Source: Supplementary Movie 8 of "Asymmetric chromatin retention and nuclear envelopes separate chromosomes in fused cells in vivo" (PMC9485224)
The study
The authors use a pulsed laser to fuse neural stem cells (neuroblasts) with their differentiating daughter cells (ganglion mother cells) in intact, dissected third-instar Drosophila larval brains, and ask how chromosomes of the two origins behave in the hybrid cell.

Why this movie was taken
It is an unfused, wild type neuroblast, filmed as the normal reference. EGFP::Cid (cyan) marks the centromere-specific histone H3 variant, so it reports centromere position. Cherry::Jupiter (white) labels microtubules. According to the opening title card, purple arrows mark the apical microtubule organizing center (MTOC), yellow arrows the basal MTOC and blue arrows Cid. It is a single merged panel; neighbouring cells in the tissue also carry the markers. Live spinning-disc confocal imaging, 60x oil objective. The printed clock reads h:mm:ss and reaches 0:57:20 at the end; the frame interval is not stated for this movie. Scale bar 1 µm.

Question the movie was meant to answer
Where are the centromeres in a normal neuroblast relative to the two MTOCs, and does this change over the cell cycle?

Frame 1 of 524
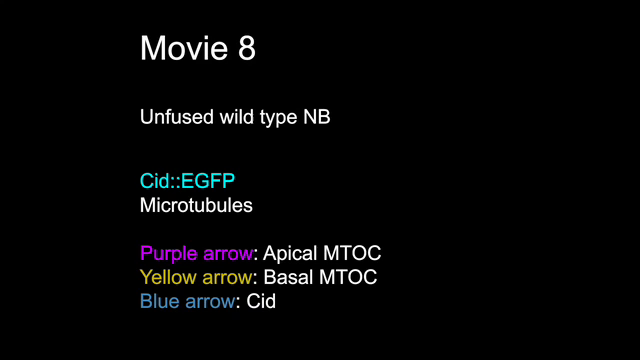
The system is a larval brain neuroblast, a stem cell that divides asymmetrically about once every one to two hours, renewing itself apically and budding off a small ganglion mother cell basally. Its two centrosomes are unequal. In other work on fly neuroblasts, the centrosome carrying the younger, daughter centriole keeps its pericentriolar material through interphase and stays anchored at the apical cortex as an active MTOC. The other sheds its material, wanders, and regains microtubule-nucleating activity only as mitosis approaches, when it forms the basal spindle pole. This holds the division axis steady from one cycle to the next.

Cherry::Jupiter will report the microtubule arrays and so reveal each MTOC as it becomes active, while EGFP::Cid marks the chromatin on which kinetochores assemble. The experiment asks whether centromeres sit near one MTOC before mitosis, and how that relation changes as the spindle captures, aligns and separates them. Centromeres might be tethered toward the apical MTOC through the nuclear envelope, or simply keep the poleward clustering left by the previous anaphase; the movie can describe position but not easily separate these causes.

No cell is visible yet, only the title card identifying an unfused wild type neuroblast, so its cell-cycle stage remains unknown.

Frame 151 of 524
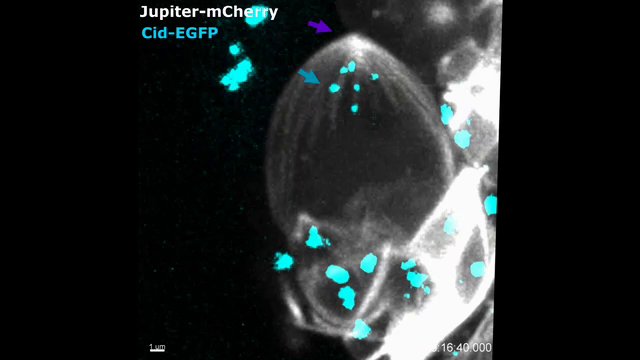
The neuroblast is in interphase or just short of mitosis, with one active MTOC organizing the cell. Jupiter-labelled microtubules converge on a bright apical focus and fan basally along the cortex, around a large dark region that is probably the nucleus, still excluding microtubules. No spindle and no second focus is evident, which fits the known interphase asymmetry: the basal centrosome has probably not yet matured.

About six Cid foci sit in the apical part of that region, roughly 1.5–4.5 µm beneath the MTOC in a cell some 13 µm long, while the basal part appears free of them. Diploid flies have eight chromosomes, so some foci probably hold paired or clustered centromeres, or lie out of view. The centromeres are therefore already polarized toward the apical MTOC before the coming spindle has formed. This one moment cannot distinguish active tethering from an arrangement left by the previous anaphase spindle.

The small cells pressed against the basal side, probably earlier daughters, hold their centromeres in larger, compact clumps.

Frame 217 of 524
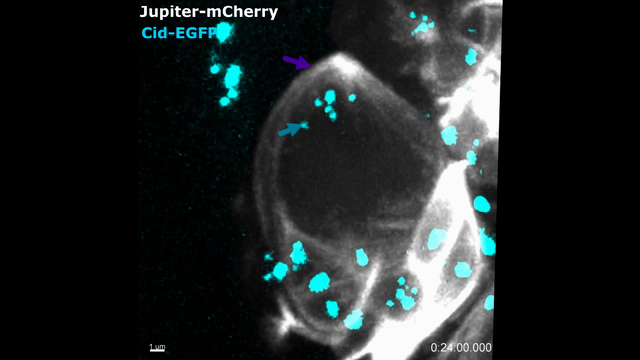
The neuroblast remains in interphase or very early prophase, and its centromeres hold their polarized arrangement. Over about seven minutes the Cid foci shift relative to one another, some close enough to merge in the image, yet they stay in the apical part of the nuclear region, roughly 2–5 µm from the MTOC. One weaker focus lies farther to the side, near the nuclear edge. Limited local motion within a stable apical cap fits either a link through the envelope to the MTOC or an inherited Rabl-like arrangement in slow-moving chromatin.

The apical MTOC stays the only strong Jupiter focus and shows no lasting growth; its centre is too bright on this display to reveal a small gain, so the movie does not yet show the centrosome maturing. Microtubules still run around the large dark region, including bundles at its basal side, and do not invade it, so the envelope is probably intact. A diffuse basal mass of microtubules that overlay part of this region retreats, and the nuclear outline looks rounder; with the loss of the streaks across its apical part, this may reflect a slightly different optical plane. No distinct basal MTOC is visible yet.

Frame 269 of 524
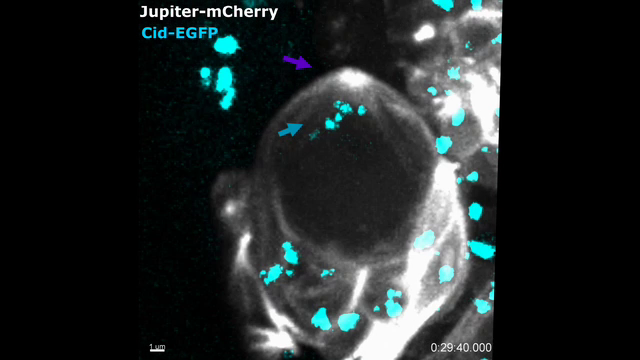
The neuroblast is still before nuclear envelope breakdown, and its outline relaxes. The pointed apex becomes a dome and the flattened flank beneath it bulges outward. Cortical tension rising before mitosis could do this, but interphase neuroblasts also change shape under pulses of cortical actin and myosin [PMC8641948]. The tissue drifts and a neighbouring cell comes into view, so a change of plane could account for part of it.

The single-MTOC array is not static. From about 0:26:00 to 0:29:30 a dense patch of Jupiter-labelled microtubules, connected by bundles to the apical MTOC about 5 µm away, brightens along one apical shoulder of the nucleus and then fades. It is probably a bundle passing through the plane; a brief flare of nucleation at the other centrosome is possible, but it leaves no lasting focus. Microtubules still outline a smooth nuclear region that excludes them.

The centromeres keep roughly 2–5 µm from the apical MTOC, loosening into an uneven arc along the apical side of the nucleus, where a link through the envelope would be possible but an inherited arrangement would also persist. One exception needs care: a single Cid focus appears inside the basal nuclear border at 0:27:20, weakens, and is gone by 0:29:20. It replaces a clump of an underlying daughter cell that disappears nearby, so it probably belongs to that cell, but a neuroblast centromere lying basally cannot be excluded.

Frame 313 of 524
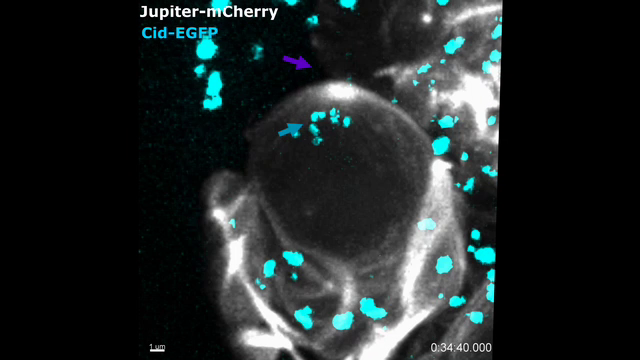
The neuroblast is probably still in late interphase or early prophase, and its dome-shaped outline settles further. Over five minutes the apical dome flattens and the flank opposite the contacting tissue swells, but the cell barely shortens: its apex and the basal border of its nucleus both shift basally, by about 1 µm and 0.7 µm, so most of the apex's descent is movement of the whole cell. Tension before mitosis or interphase cortical pulses could round it; the movie labels neither.

Jupiter-labelled microtubules thin out along the flanks, leaving the nuclear border fainter, while the apical MTOC stays strong. The long interphase array may be giving way to shorter, more dynamic microtubules, or those bundles may have left the plane. Microtubules have not invaded the interior, so nothing yet indicates envelope breakdown, and no basal MTOC is recognisable.

The centromeres reshuffle from minute to minute, separating into as many as seven or eight Cid foci and regrouping, but stay about 1.5–5 µm from the apical MTOC. They move with the apex and with the nucleus, so holding this distance does not by itself show that the MTOC tethers them.

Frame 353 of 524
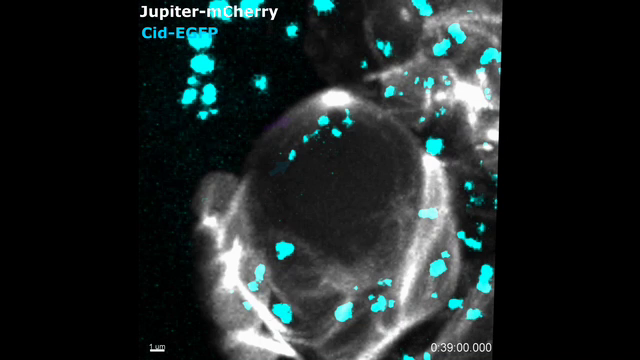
The neuroblast is probably still in late interphase or early prophase, with its nucleus closed and its centromeres lining up along the apical nuclear border. The Cid foci first split into a group beneath the MTOC and another farther down one flank. By 0:39:00 most form a loose row from about 1.5 to 5 µm from the MTOC, tracing the edge of the microtubule-free region, with one or two just inside it. One is drawn out into a thin thread at this time point, perhaps a centromere under tension or two partly out of plane. The row strengthens the case for attachment at the envelope, but the unequal distances suggest centromeres are not held by links of one fixed length.

The apical MTOC stays a strong cap flattened against the cortex, without a clear gain in Jupiter, and short microtubules run from it over the nuclear shoulder beside the row. Jupiter signal also gathers faintly along the basal nuclear border and one basal flank, blurring it, though a plane change could explain this. The microtubules there do not yet converge on a recognisable basal MTOC.

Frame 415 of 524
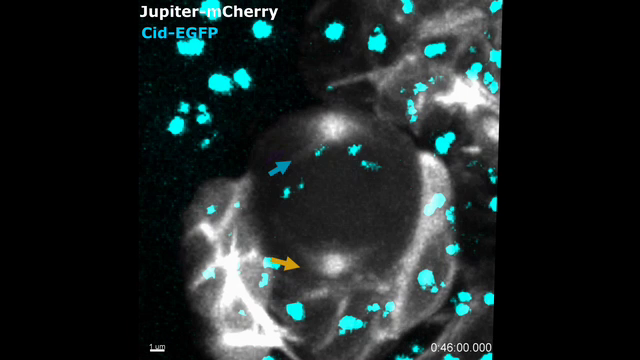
The neuroblast has entered prophase: its second centrosome matures into a basal MTOC, and a bipolar layout forms around a nucleus that is still closed. Microtubules brighten on the basal flank at about 0:40:00 and form a clear Jupiter focus by 0:41:20. This focus strengthens and travels about 3.5 µm around the nucleus in under five minutes, ending almost opposite the apical MTOC, some 9 µm away. Growing asters or dynein at the envelope or cortex probably drive it there. The apical MTOC changes too: from a flattened cap it becomes a round aster and sinks from under 1 µm to about 1.7 µm below the cortex, and the apical nuclear border recedes ahead of it. Its interphase hold on the cortex therefore seems to loosen as it takes on short, dynamic mitotic microtubules.

The centromeres follow neither pole simply. Most Cid foci sink with the apical nuclear border and so stay about 2–4 µm from the apical MTOC, now under both nuclear shoulders, while a lateral pair sits about 5–6 µm away, almost equidistant from the two poles. Some foci look ragged or paired, perhaps from chromosome condensation. The apical bias therefore outlasts the one-MTOC stage; microtubules still do not invade the nucleus, so the basal pole probably cannot yet capture kinetochores.

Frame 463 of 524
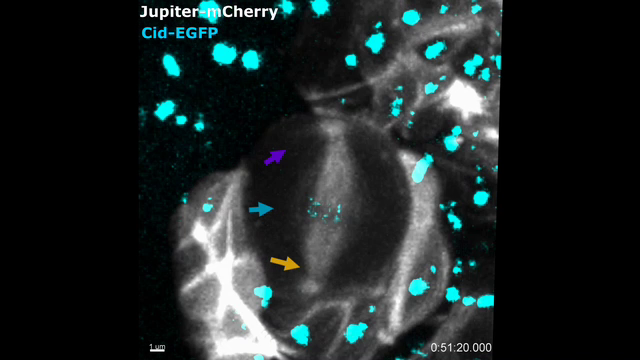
The neuroblast passes from prophase to metaphase, and its centromeres lose their apical bias as the spindle forms. At 0:46:40 the nucleus still has a sharp apical border and most Cid foci remain apical. Between then and 0:47:20 that border dissolves, so the envelope has probably become permeable, and the foci move basally, from about 28% to 40% of the way between the poles. Jupiter fibres become visible in the nuclear region only at about 0:47:40, so release from the apical border or pushing by the apical aster may start the move before basal microtubules are seen to reach the centromeres. By 0:48:40 a bipolar spindle surrounds them, and by 0:49:20 they lie at the equator. Kinetochore capture from both poles, probably helped by motors on chromosome arms, would complete this congression.

The apical MTOC first sinks further, about 2 µm below the cortex, bringing the poles to about 8.7 µm apart; it then moves back apically and the spindle lengthens to about 11 µm by 0:49:20. The spindle narrows and tilts slightly, while the pole foci dim as microtubules fill it. The Cid foci become smaller and more numerous, gathering within a band about 2 µm wide, roughly 5.5 µm from each pole. Their rough separation into two tiers suggests bioriented sister centromeres under tension. Anaphase has not begun.

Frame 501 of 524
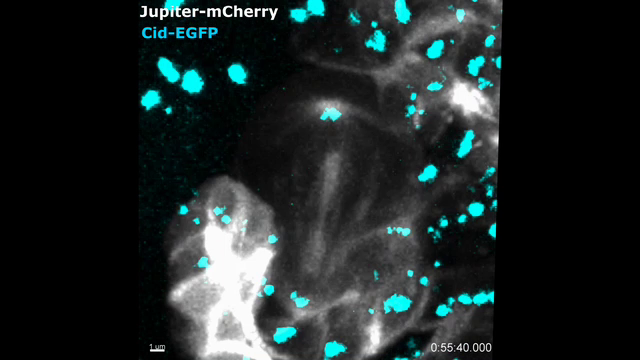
The neuroblast goes through anaphase into telophase, delivering one centromere set to each MTOC. At 0:52:40 the two Cid tiers are still only about 1.5 µm apart; by 0:53:20 they are about 5.5 µm apart, so cohesin cleavage has probably released the sister chromatids. By 0:54:00 each set lies within about 1.5 µm of its pole, while the poles themselves have moved apart only slightly. Kinetochore-fibre shortening (anaphase A) therefore dominates early, and later pole separation, from about 12 to 14 µm, adds spindle elongation (anaphase B).

Jupiter-labelled microtubules thin out, then bundle between the sets as a central spindle. The basal part of the cell narrows between its neighbours while the apical part stays broad, probably an asymmetric cleavage furrow, though no complete division is visible.

The apical centromeres merge into a compact clump less than 1 µm from the strong apical MTOC. Anaphase thus recreates the apical bias seen before mitosis, supporting inheritance as its origin, but tethering may still maintain it.

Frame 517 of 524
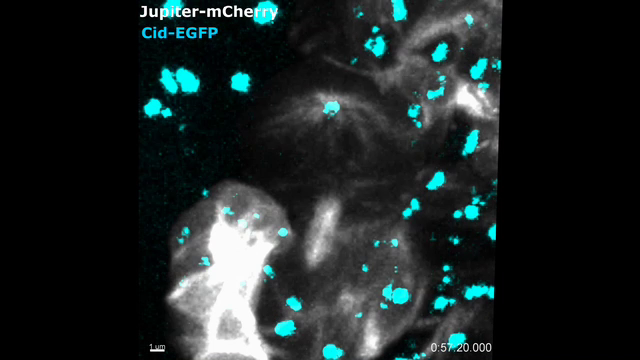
The neuroblast is in late telophase, with its central spindle compacting, probably as the cytokinetic furrow closes around it. At 0:56:00 several parallel Jupiter-labelled bundles span the midzone. By 0:57:00 they have gathered into one thick, brighter rod, shortened from about 8 to 5 µm. Most of the loss is at its apical end, so the remaining midzone lies nearer the future ganglion mother cell, as expected of asymmetric division. Antiparallel crosslinkers and furrow constriction probably bundle it, but abscission is not visible.

The apical MTOC changes from a flat cap into an aster, sending microtubules along the cortex and around a dark area beneath it, probably the re-forming nucleus. This begins to rebuild the interphase array. The apical Cid clump tightens to about 1 µm and stays beside the MTOC; a compact basal clump remains opposite. The stem cell thus leaves mitosis with its centromeres already apical. Inheritance can establish that position, while its persistence through the earlier shape changes still leaves room for tethering.

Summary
A neuroblast renews itself by dividing along a stable apical–basal axis. At about 0:17–0:39 this one has a single lasting MTOC at the apical cortex, and its centromeres occupy the apical side of a nucleus that excludes microtubules. The cell's outline relaxes into a dome over this time, with little change in length, and by 0:39:00 most Cid foci line the apical nuclear border. A basal MTOC becomes clear at 0:41:20 and moves to nearly opposite the apical one by about 0:46. Meanwhile the apical MTOC rounds up and sinks away from the cortex, and most centromeres stay on its side of the nucleus. The apical nuclear border dissolves between 0:46:40 and 0:47:20, implying envelope breakdown; the centromeres start moving basally then, and fibres are visible among them by 0:47:40. Both poles then probably capture kinetochores, and the centromeres reach the equator by 0:49:20, remaining there at 0:51:20. Anaphase begins at about 0:53, and each centromere set lies near its own pole by 0:54:00. By 0:57:20 the central spindle has compacted, and a tight apical Cid clump sits beside an apical aster that is rebuilding the interphase array. Abscission is not seen.

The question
The movie answers clearly for position in this one cell. Before mitosis the centromeres lie near the apical MTOC, mostly 2–5 µm away (frames 151–353), and most remain there after the basal MTOC appears (frames 353–415). A single focus at the basal nuclear border at 0:27:20–0:29:00 probably belongs to an underlying daughter cell, but this is not certain. The centromeres move to the equator, roughly 5.5 µm from each pole, in metaphase (frames 415–463), then separate to both MTOCs in anaphase (frames 463–501). The stem cell's set ends next to its apical MTOC (frame 517). The cause is answered only partly: anaphase can create the apical bias, but the movie cannot separate inheritance from tethering. It does not follow this daughter set into the next interphase. Another unfused wild type neuroblast from the same study (Movie 9, Cid with chromatin) does: its Cid cluster stays at the apical tip of the chromatin for about half an hour after division. That supports inheritance and persistence, but does not show what maintains the position. Out-of-plane foci may be missed.

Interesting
1. Most centromeres form a row along the apical nuclear border, one drawn into a thread at a single time point (0:39:00). This could reflect envelope attachment, perhaps under force from the MTOC. Confidence is moderate for the row and low for force. Depolymerizing microtubules, ablating the apical MTOC or depleting LINC-complex proteins in interphase, with a lamin marker, would test whether the bias needs continuous tethering.

2. The basal MTOC moves about 3.5 µm around the closed nucleus without most centromeres following, while they sink with the apical MTOC and nuclear border. The apical MTOC may have a privileged link, or it may simply push back the border beneath which immobile chromatin lies. I am fairly sure of the movements, not the reason. Forcing both centrosomes to stay active in interphase, for example by centrobin manipulation, would show whether centromeres then divide between them.

3. The central spindle shortens mainly from its apical end in telophase, leaving the midzone basal. Asymmetric cortical expansion or furrow position could cause this. Confidence is moderate, because tilt could contribute, although the unfused control with labelled chromatin (Movie 2) also ends with a basal midzone remnant. Three-dimensional imaging with myosin and midzone markers, in polarity mutants, would test it.

